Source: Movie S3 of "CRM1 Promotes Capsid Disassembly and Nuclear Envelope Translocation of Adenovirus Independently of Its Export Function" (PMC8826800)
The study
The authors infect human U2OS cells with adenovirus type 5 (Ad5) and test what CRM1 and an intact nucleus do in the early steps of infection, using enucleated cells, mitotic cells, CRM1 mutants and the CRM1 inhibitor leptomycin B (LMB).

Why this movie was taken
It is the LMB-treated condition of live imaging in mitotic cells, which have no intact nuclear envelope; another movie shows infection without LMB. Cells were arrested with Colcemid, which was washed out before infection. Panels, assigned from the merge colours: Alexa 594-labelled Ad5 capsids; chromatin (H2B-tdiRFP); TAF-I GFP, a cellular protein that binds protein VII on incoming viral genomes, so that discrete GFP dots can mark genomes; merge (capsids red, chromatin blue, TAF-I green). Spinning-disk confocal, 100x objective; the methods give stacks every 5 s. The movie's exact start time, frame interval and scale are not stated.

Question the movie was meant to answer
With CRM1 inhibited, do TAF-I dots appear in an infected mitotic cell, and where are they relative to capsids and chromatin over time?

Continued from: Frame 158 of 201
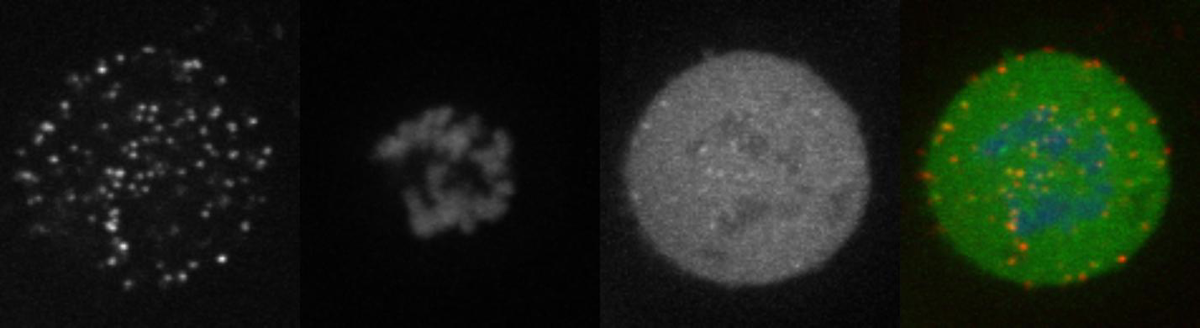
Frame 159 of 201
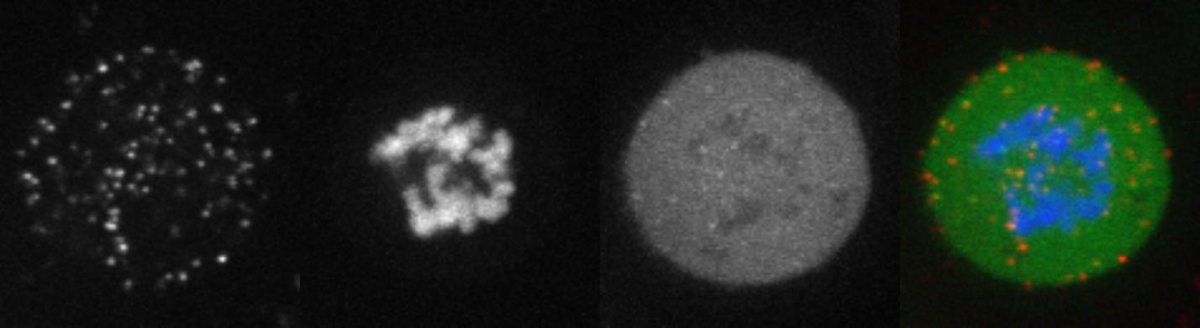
The chromosomes are unchanged: H2B returns to its earlier brightness in a single step, with the same ring, gap and central piece. This confirms that the previous dimming was a display or illumination effect, not histone loss or decondensation. The cell is still in prometaphase.

TAF-I still shows accessible protein VII. The main dot on the held capsid in the gap keeps its strength, while the other points of the short row fade toward the grain, so those remain unproven as separate genomes. A dot on the capsids at the foot of the ring's side is now clear, and points on two peripheral capsids persist from the last view, including the one that had just appeared. One frame is a short test, so the peripheral points still need to last.

The capsid-free dot on the chromosomes is also unchanged. Apart from it, no TAF-I dot stands out away from capsids, so genomes separating from their shells are still not shown.

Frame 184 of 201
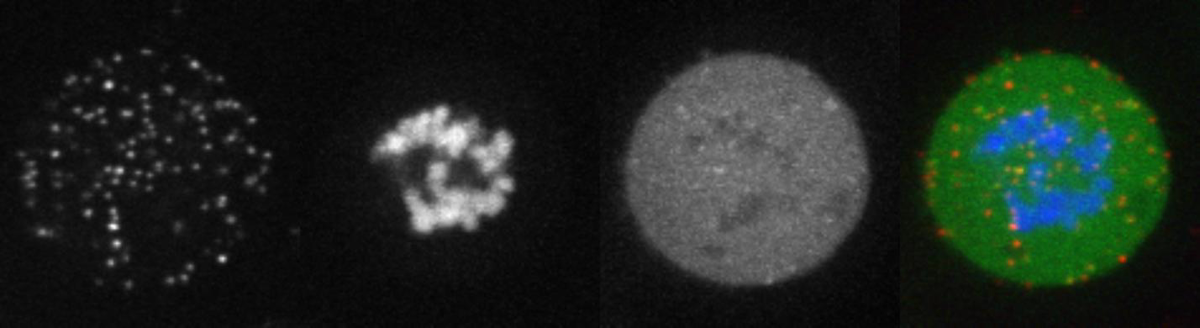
Protein VII stays accessible at several held capsids: TAF-I keeps points throughout on the capsid in the gap of the chromosome ring, on one at its inner edge and on the stack at the ring's side. Weaker points come and go toward the ring's hollow. In the cytoplasm outside the ring, TAF-I gathers at a few sites and finally on or near capsids on opposite sides of the cell. These may be partly opened, moving capsids. The share of capsids with a TAF-I point no longer rises, staying near 18%, so exposure has levelled off or new cases are hidden by noise. The one lasting capsid-free dot is still that on the chromosomes, which may not be viral, so genome release is not shown.

The gap capsids and the stack at the ring's edge barely move. A winding row crossing one arm of the ring shifts early, then largely keeps its shape, so some capsids there probably become restrained too, perhaps on spindle microtubules or chromosomes. Peripheral strings keep changing. All capsids dim together midway and recover, so this is display or illumination, not disassembly. The cell remains in prometaphase.

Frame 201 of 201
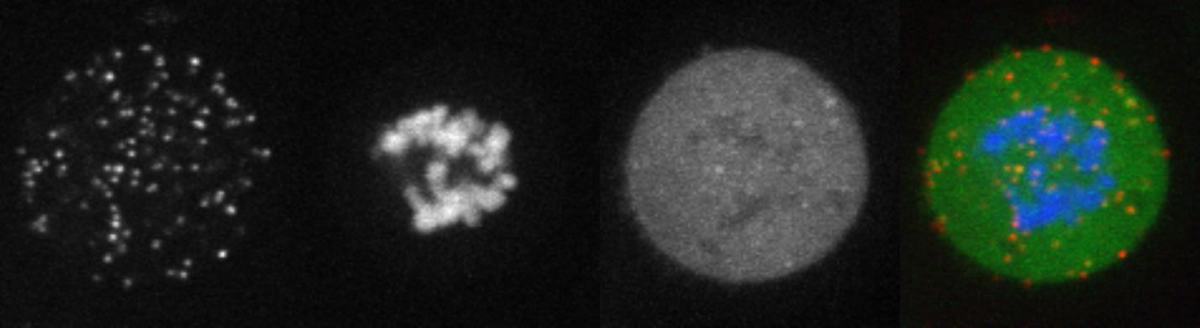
Protein VII stays accessible at the capsid in the gap of the chromosome ring: TAF-I keeps a dot there in every frame and it is clear at the end, still on a held capsid. The dot on a capsid at the ring's inner edge also persists. Another TAF-I signal, in the peripheral cytoplasm on or near mobile capsids, recurs at nearly the same place from start to finish, which suggests that exposure does not require chromatin. The capsid-free dot on the chromosomes weakens toward the end.

The gap capsids and much of the stack at the ring's edge stay restrained while others rearrange. The chromosomes only jostle, so the cell ends the movie in prometaphase.

Overall, TAF-I reaches a growing minority of capsids with CRM1 inhibited, and those genomes remain with or very near their shells. The only lasting capsid-free dot lies on chromatin and may be the cell's own TAF-I. This could fit LMB hindering genome separation rather than capsid opening. But in the paper's other infected mitotic cell (Movie S2, presumably without LMB) late TAF-I dots also lie mostly on capsids, so this movie alone does not show an LMB effect.

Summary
Ad5 capsids must open before TAF-I can bind protein VII on their genomes. This cell stays in prometaphase throughout, without an intact envelope, so neither docking at a nucleus nor import through pores limits access to chromatin. From frame 1, capsids lie at the cell edge, in the cytoplasm and among the chromosomes, while TAF-I is diffuse.

TAF-I then gathers on capsids gradually. The first lasting candidate is peripheral: about frames 33–46 it lies on a bright particle, and when that particle parts near frame 47 TAF-I goes with the dimmer capsid and recurs there to about frame 73. Weak points recur on capsids beside the chromosomes from about frames 76–99, and the capsid in the ring's gap carries one in every frame from 100 to 201. The share of capsids inside the cell with a TAF-I point rises from under 1% in frames 1–40 to about 18% after frame 140, where it levels off; about 1% is expected by chance then. A separate, capsid-free dot lies on the chromosomes from about frame 110 and weakens at the end. The single-frame brightness changes at frames 154, 158 and 171 are display or illumination effects. If frames are 5 s apart, the movie lasts about 17 minutes, but neither interval nor start time is stated.

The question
Mostly answered for this cell. TAF-I dots do appear with CRM1 inhibited, absent in frame 1 and more numerous later. Nearly all lie on capsids, both beside the chromosomes and in the peripheral cytoplasm, so exposure does not require chromatin. The same bright capsid lacks TAF-I early and gains it later, and other bright capsids never do, which argues against simple bleed-through.

One lasting dot has no capsid and lies on chromatin. It could be a released genome, but TAF-I is known at prometaphase centromeres (PMC7518443), and the study's mitotic cell with an empty capsid panel (Movie S4) shows similar dots on chromosomes. So genome release is not shown. In Movie S2, the other infected mitotic cell and presumably the untreated one, TAF-I-positive capsids reach about 19–28% and late dots again mostly coincide with capsids. One cell each, with unknown start times, cannot show an LMB effect on timing or separation; genomes outside the imaged depth or freed by a short distance would also be missed.

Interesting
Capsids beside the chromosomes become steadily more restrained. The correlation between successive capsid images there rises from about 0.5 in frames 1–20 to 0.9 in frames 181–201; in the outer cytoplasm it rises only from 0.4 to 0.6. Spindle microtubules, dynein near a pole, or trapped membranes could hold them. I am confident of the restraint but not its cause. Labelled tubulin and endosomes, with acute nocodazole or dynein inhibition, would test this.

Two bright particles, one peripheral near frame 47 and one at the ring near frame 112, part into dimmer ones. Bright particles may thus be several capsids held together, perhaps in one endosome, with TAF-I reaching only some. An endosome-damage marker such as galectin-3 would tell whether parting marks escape. One bright edge capsid, by contrast, barely moves from frame 1 to 201 and never gains a TAF-I dot; it may never have entered the cytoplasm.

The chromosomes neither align nor separate, although they slowly rearrange and the small central piece joins the ring by about frame 88. Slow recovery from Colcemid is a simple explanation, and the cell in Movie S2 also fails to reach anaphase. LMB could still contribute, since it blocks CRM1-dependent recruitment of RanBP2 to kinetochores and spindles (PMC12246119). Timing mitosis in uninfected cells after washout, with and without LMB and with LMB-resistant CRM1, would separate these.

